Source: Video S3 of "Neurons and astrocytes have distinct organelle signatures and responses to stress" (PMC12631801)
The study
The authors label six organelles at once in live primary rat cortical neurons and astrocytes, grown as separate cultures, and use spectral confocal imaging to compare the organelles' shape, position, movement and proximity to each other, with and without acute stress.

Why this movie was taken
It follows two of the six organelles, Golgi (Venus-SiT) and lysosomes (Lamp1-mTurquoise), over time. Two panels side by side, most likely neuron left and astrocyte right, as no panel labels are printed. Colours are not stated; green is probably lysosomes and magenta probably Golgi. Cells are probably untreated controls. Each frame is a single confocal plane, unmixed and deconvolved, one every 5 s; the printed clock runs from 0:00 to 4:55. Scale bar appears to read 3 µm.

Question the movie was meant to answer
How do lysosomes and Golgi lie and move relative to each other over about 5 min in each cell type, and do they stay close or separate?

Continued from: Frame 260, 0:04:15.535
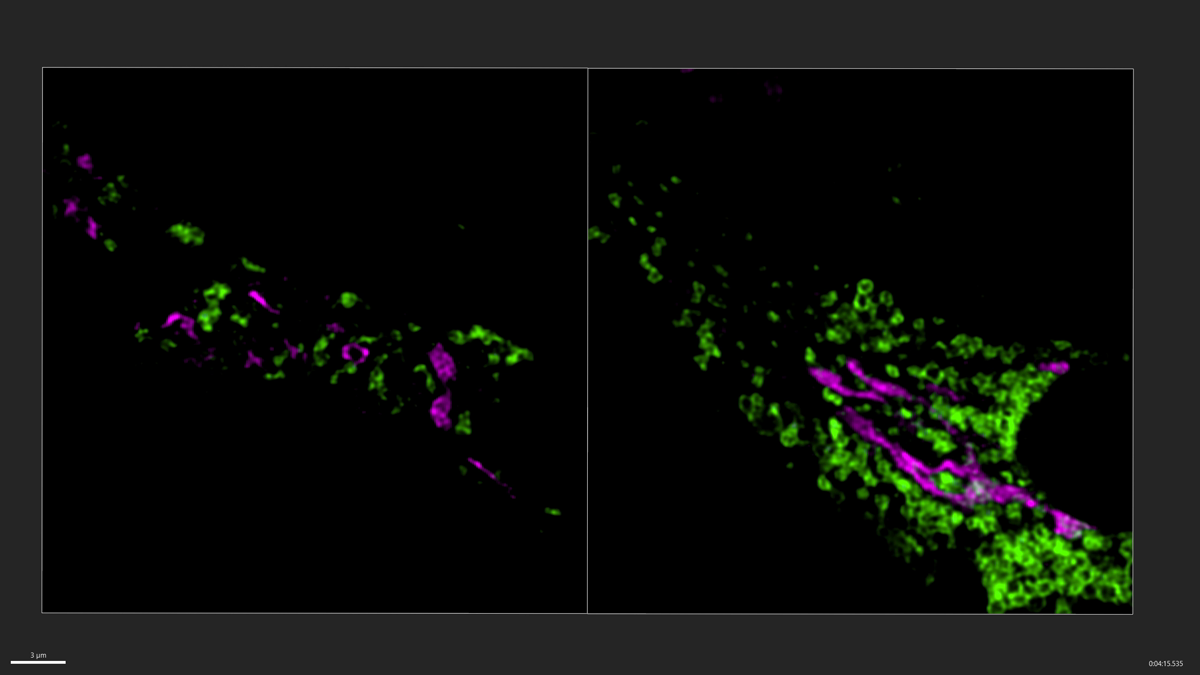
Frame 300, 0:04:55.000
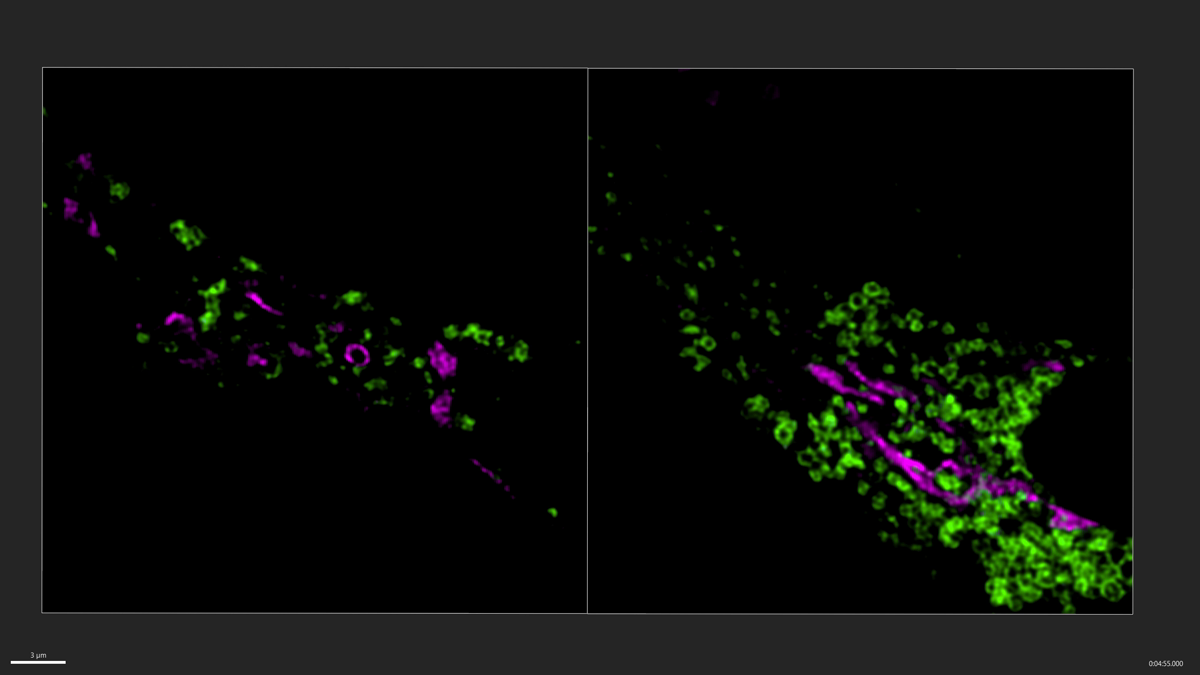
Over the five minutes, Golgi and lysosomes stay neighbours in both cells even as many individual lysosomes change places. The astrocyte's outer lysosomes again rearrange most. The row along the nucleus opens small gaps late, while the packed lower cluster keeps its density, so crowding is not equally loose everywhere. Some pairings last: a bright Lamp1 body stays in the pocket between two Golgi strands throughout this interval, perhaps tethered or simply boxed in. The thick Golgi band thins to about half its signal before its end beside the nucleus, by thinning or leaving the plane. Of the curved thread, only short pieces return. The large Lamp1 ring is not seen as a clear outline again, although the 1 µm ring beside it stays distinct.

In the neuron, a Lamp1 body again sits on the outermost Golgi strand in most samples, even as the strand's own signal falls to about a third of its starting level. The body beyond the strand holds one place throughout, stretches to a two-ended shape about 1.2 µm long at 4:45 to 4:50, then rounds up again: a brief pull or two lysosomes passing, with no fission resolved. It fits a paused phase of stop-and-go motility. One lysosome group separates from the end of the chain near the broad Golgi pieces, while the Golgi ring holds its place.

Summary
The Golgi acts as a slow landmark in both cells, while motors, crowding and perhaps tethers set where lysosomes pause around it. In the neuron, short Golgi pieces, including a ring, hold their places from 0:00 to 4:55. Two that fade by 1:50 partly return by 2:20, which fits loss of focus. Lysosomes move in stops and runs: one probably travelled about 4 µm in 10 s before 0:30, while a Lamp1 body, or a succession of them, stayed on the outermost Golgi strand in nearly every sample, faint between about 3:25 and 4:15.

In the astrocyte, long Golgi ribbons keep their layout but change locally. Two joined twice, at about 0:05 to 0:40 and 1:40 to 2:05, and parted both times. A thin Golgi thread between a branch and the upper ribbons came and went along one path from about 2:05, and was continuous from 3:50 to 4:10. The sparse outer lysosomes rearranged most, and the packed lower cluster, held probably by crowding, kept its density. A 2 µm Lamp1 ring, visible from 0:55, was lost and regained around 2:40, then faded after about 4:05. No fusion or fission was resolved.

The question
The movie answers this partly. Lysosomes and Golgi stay close as populations in both cells, but many individual lysosomes change neighbours. The frames at 0:00, 2:20 and 4:55 show the kept arrangement; those at 0:30 and 1:00 show one lysosome leaving the neuron's outermost strand while another stays on it. In the astrocyte, lysosomes flank continuous ribbons; in the neuron, small clusters sit between separate pieces. Lamp1 overlap on the astrocyte's thick Golgi band rises from about 6 to 18% by 0:30, falls, and rises again to about 15% near 3:30, so it does not show stable contact. One plane, 5 s sampling and one cell of each probable type cannot establish membrane contact, track every lysosome or support a general cell-type difference.

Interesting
First, the neuron's outermost Golgi strand, lying apart from the rest and almost always carrying Lamp1, could be an outpost supplying a dendrite or an extension of the somatic Golgi; in cultured rodent neurons the somatic Golgi often extends into one main dendrite [PMC7726432]. It looks broken by 4:55, with about a third of its starting signal, while the neuron's Golgi as a whole lost about a quarter. I am moderately sure it is isolated in this plane. Volume imaging with a dendrite marker, and photobleaching to test continuity, would separate these.

Second, the astrocyte's large Lamp1 ring, bordered by smaller rings, may be an enlarged lysosome or late endosome exchanging contents with neighbours. I am fairly confident it is one compartment, but not that it exchanges anything, nor whether it finally left the plane or collapsed. Fast volume imaging with a loaded dextran and a late-endosome marker would test this.

Third, the astrocyte's Golgi ends 1.1 to 1.7 µm from where it began, shifting roughly together. In the paper's wider view of this cell, the nucleus moves with the Golgi over about a minute (2:40 to 3:35), while most background structures nearby barely move. That favours slow movement of the whole cell body over repositioning of the Golgi alone or stage drift, with moderate confidence. Tracking nucleus and substrate markers for the full five minutes would test it.

